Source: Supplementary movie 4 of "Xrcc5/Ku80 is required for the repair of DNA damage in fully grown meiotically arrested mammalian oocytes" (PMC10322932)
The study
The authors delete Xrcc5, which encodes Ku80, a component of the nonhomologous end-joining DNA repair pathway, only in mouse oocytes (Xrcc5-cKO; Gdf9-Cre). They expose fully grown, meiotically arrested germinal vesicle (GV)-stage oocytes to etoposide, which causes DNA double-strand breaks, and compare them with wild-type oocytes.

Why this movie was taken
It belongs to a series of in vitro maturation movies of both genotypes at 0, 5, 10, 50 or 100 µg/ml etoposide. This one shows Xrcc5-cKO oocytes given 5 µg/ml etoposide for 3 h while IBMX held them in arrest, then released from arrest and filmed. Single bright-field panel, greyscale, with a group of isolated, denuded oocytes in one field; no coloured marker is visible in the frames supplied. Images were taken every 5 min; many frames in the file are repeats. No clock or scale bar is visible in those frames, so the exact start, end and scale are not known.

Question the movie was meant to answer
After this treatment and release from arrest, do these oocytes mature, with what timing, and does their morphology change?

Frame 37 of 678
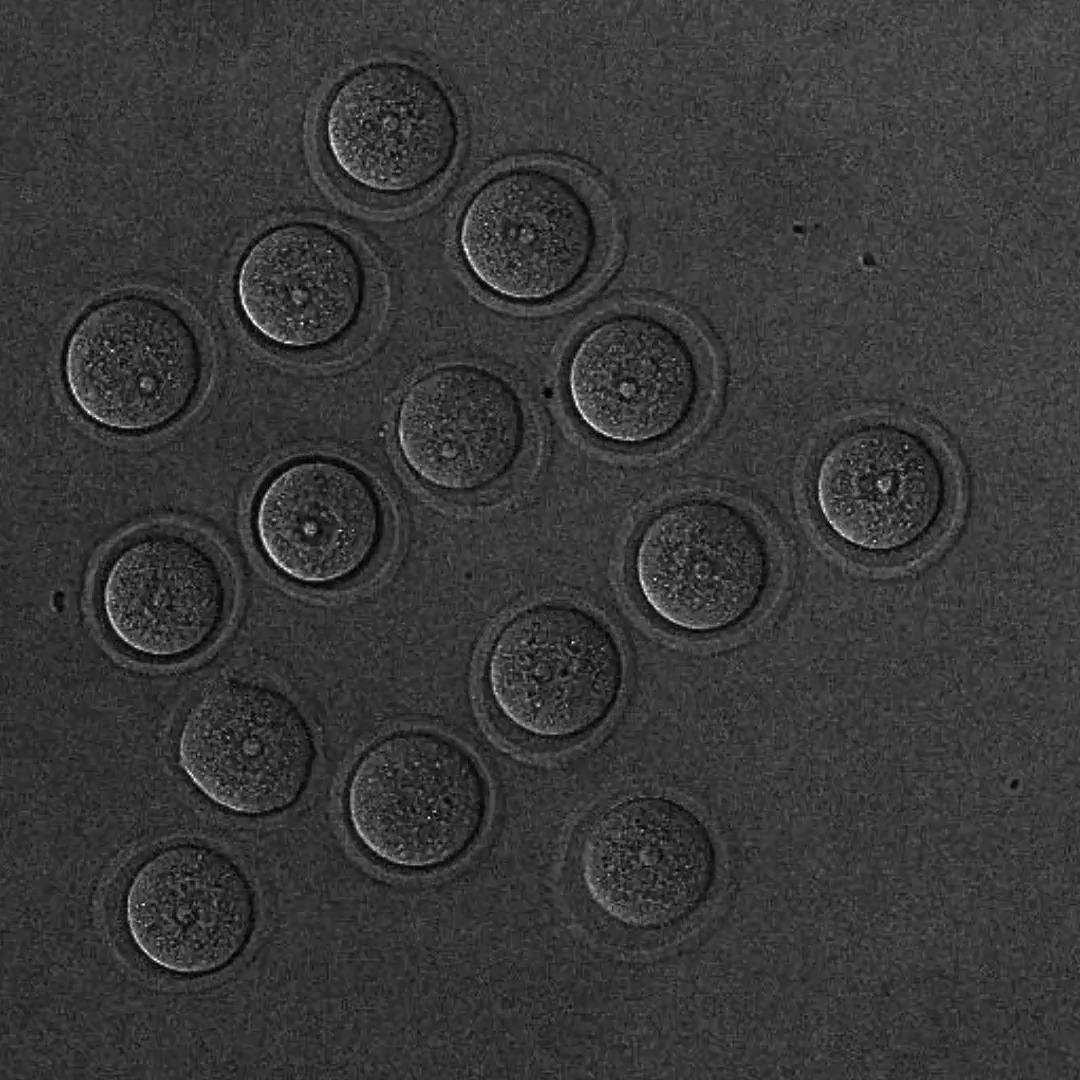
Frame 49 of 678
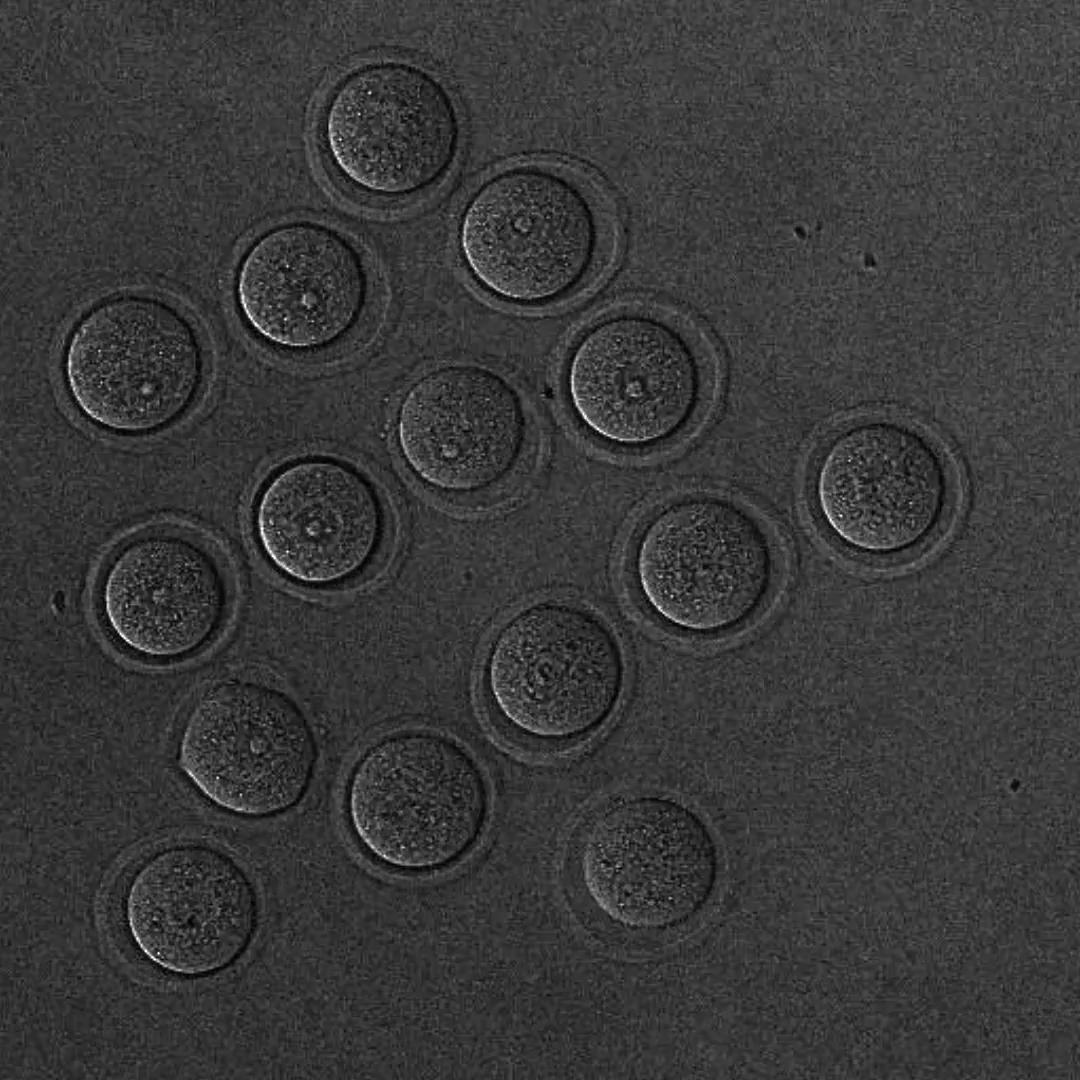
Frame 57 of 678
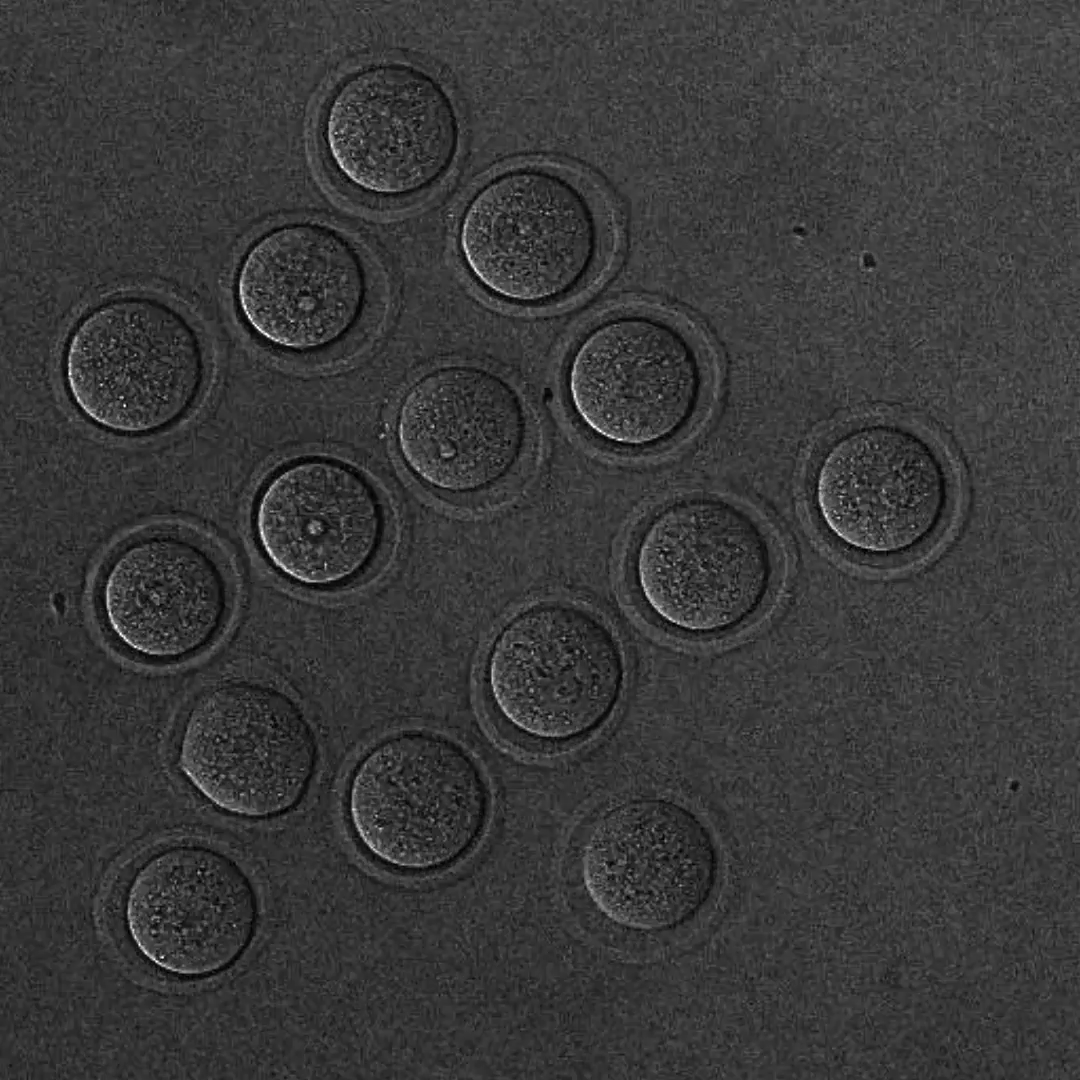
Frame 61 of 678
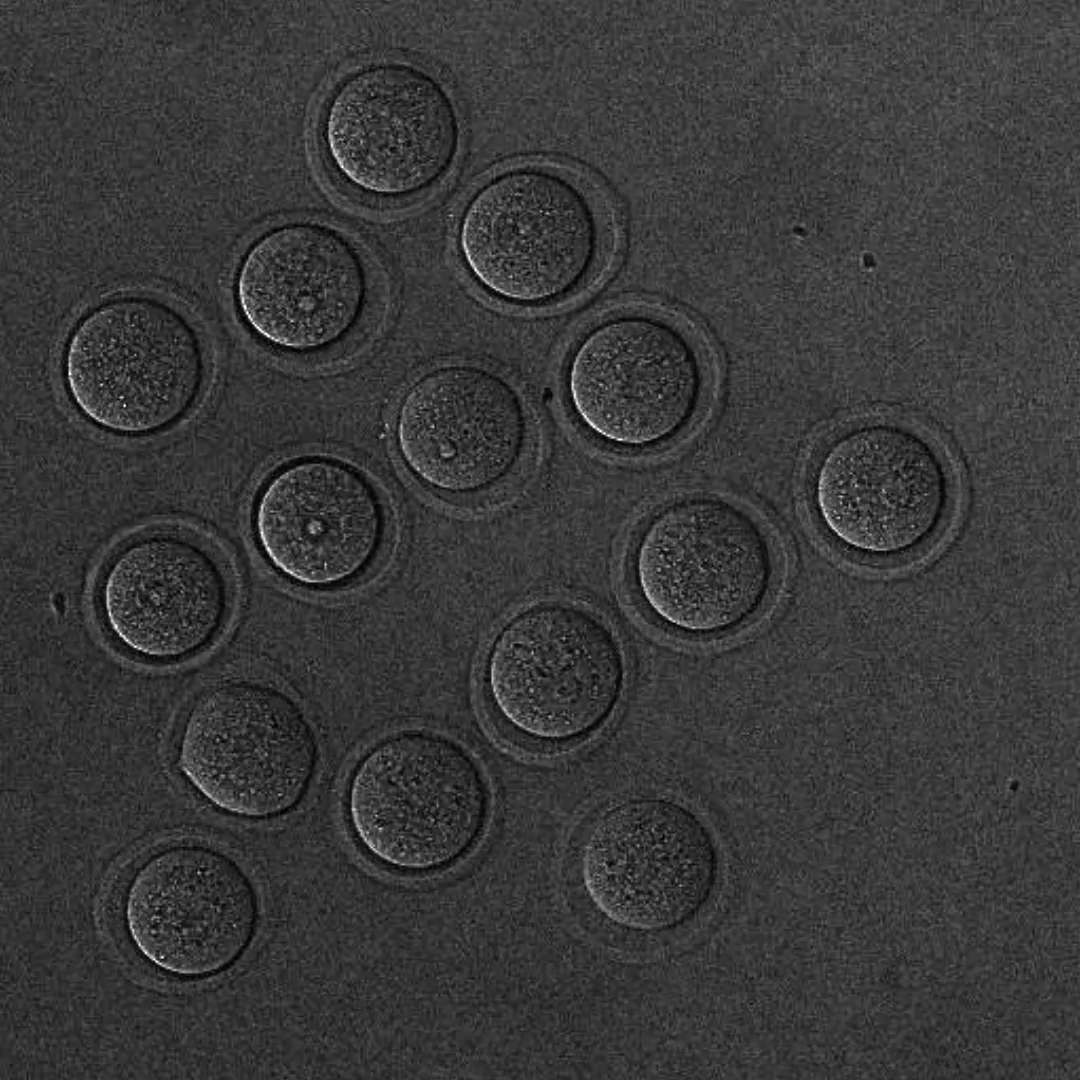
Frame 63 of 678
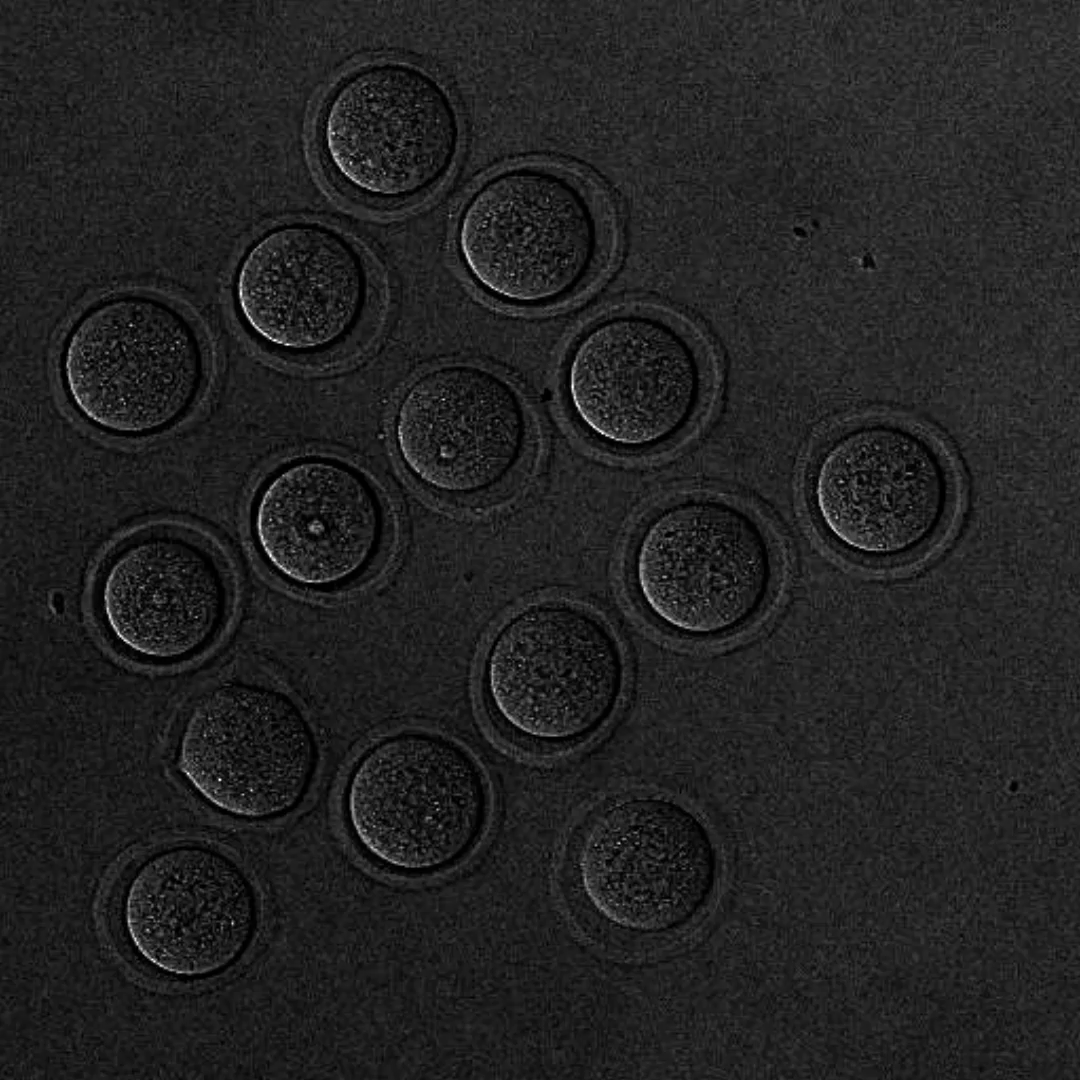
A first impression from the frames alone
Entry into meiosis I is permissive, but no first polar body appears in about 13 h. Seen: nucleoli vanish in fourteen cells, twelve of them by frame 63, and no cell bulges or shows a polar body by frame 677. According to the notes, most untreated companion oocytes extrude one by then, and wild-type oocytes at the same dose also stop. Inference: the damage response acts between envelope breakdown and anaphase I, and losing Ku80 adds no visible block at entry. In other mouse oocytes etoposide sustains the spindle checkpoint. Nothing here shows whether these cells have a bipolar spindle.

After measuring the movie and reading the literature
Etoposide-damaged mouse eggs start meiosis but stall
Fourteen of fifteen mouse oocytes lacking the repair protein Ku80 and exposed to a DNA-breaking drug lost their nucleolus after release, but none of the fifteen formed a visible polar body in about 13 hours, a result the source paper already plots.

A fully grown mouse oocyte waits in prophase with a visible nucleus. Once released it dissolves the nuclear envelope, builds a spindle and, hours later, divides off a small polar body. What this movie cannot show should come first: it carries no chromosome, spindle or checkpoint marker and stops at about 13 h, so where and why the cells stop is inference.

What is seen is clear. Of fifteen Ku80-deficient oocytes given 5 µg/ml etoposide, fourteen lose the nucleolus, twelve of them by frame 63. None of the fifteen shows a polar body. I also measured how strongly each cell's image changes over about 50 minutes. None of the fifteen exceeds 0.35. In the untreated movies 9 of 12 wild-type and 9 of 10 knockout cells do, and 9 and 7 of these have visible polar bodies. The measure therefore finds polar bodies where they exist, but it also fires on shrinkage, debris and passing shadows: three of fifteen wild-type cells at 5 µg/ml exceed 0.35 without forming one.

The other treated movies mostly agree. No completed polar body was seen in 15 wild-type oocytes at 5 µg/ml, or in 11 wild-type and 13 knockout oocytes at 10 µg/ml. Two cells qualify this: one wild-type oocyte at 10 µg/ml indents its cortex in the last frames, probably a late extrusion, and one knockout oocyte forms a slow bulge that has not detached. The block is strong but may be a delay in some treated cells.

The first reader's reading, a block after envelope breakdown, fits. That it precedes anaphase and comes from the spindle checkpoint is borrowed from published work on mouse oocytes with intact Ku80, where etoposide spares breakdown and blocks meiosis I for up to 25 h. Because wild-type oocytes are already near zero, nothing here tells whether Ku80 loss strengthens the arrest; inhibiting end joining with a drug elsewhere suggests it can.

None of this is new. The paper says breakdown is normal and almost all treated oocytes fail to reach metaphase II, and Supplementary Figure 3 plots it, citing this movie. One comparison is left: by 6 h wild-type oocytes have cleared most of the damage mark and knockout oocytes have not, yet both stop equally. Those measurements come from different cells, so this is only a lead. The finding is real, broadly well interpreted, and already reported.

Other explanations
(a) Delay, with extrusion after filming in many cells, about 7%: for, 1 of 11 WT 10 µg/ml oocytes changes shape only in the last ~20 frames; against, controls extrude mainly from frames ~477-645, the paper's scheme follows MI-to-MII to 16 h after release, and PMC4659839 reports the vast majority of etoposide-treated MI oocytes still blocked at 25 h. (b) Anaphase with failed cytokinesis, about 3%: no bulge or shape jump in 15 of 15, but no molecular marker. (c) Polar bodies hidden by focus, about 1% as a general explanation: 0 of 15 shape jumps, and overlying polar bodies are visible in controls. (d) Bad dish or batch, about 1%: illumination and focus differ between movies and there is one movie per condition, but the paper pools 3 experiments and more than 50 oocytes per group.

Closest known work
Nearest: PMC10322932 (source, opened, main text read): same cells, same result, nothing new left in the finding. PMC4659839 (opened, passages): GV-stage etoposide leaves breakdown timing normal and gives a dose-dependent MI block lasting to 25 h; differs in having no Ku80 deletion and in testing SAC components. PMC4667640 (opened, passages): 100 µg/ml for 1 h, under 20% extrude a polar body, spindle size and shape unaffected, SAC inhibition overrides the arrest (abstract). PMC5665484 (opened, passages): etoposide halts securin loss within about 28 min. PMC10068936 (opened, passages): the ligase IV inhibitor SCR7 lowers polar body extrusion further after etoposide 50 µg/ml for 30 min and leaves breakdown unchanged; a drug test with room above the floor. PMC13490734 (opened, passages): denuded oocytes given 10 µg/ml for 2 h at the start of maturation complete it, unlike those here; exposure differs. PMC10603181 (abstract only): Ku80 loss in primordial follicles, another stage.

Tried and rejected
A radial outline fit was too noisy to separate treated from untreated and is not used; a check returned nothing and a check ran out of memory. The image-change test replaced them and was extended to both 10 µg/ml movies and to the two edge cells first left out. Its false positives were then inspected: WT 5 µg/ml, WT 10 µg/ml, cKO 10 µg/ml. Checked and rejected: cell 11's pointed cortex as a polar body, and gross loss of focus. Not run: frames before 170 in the shape test, and automated timing of nucleolus loss.

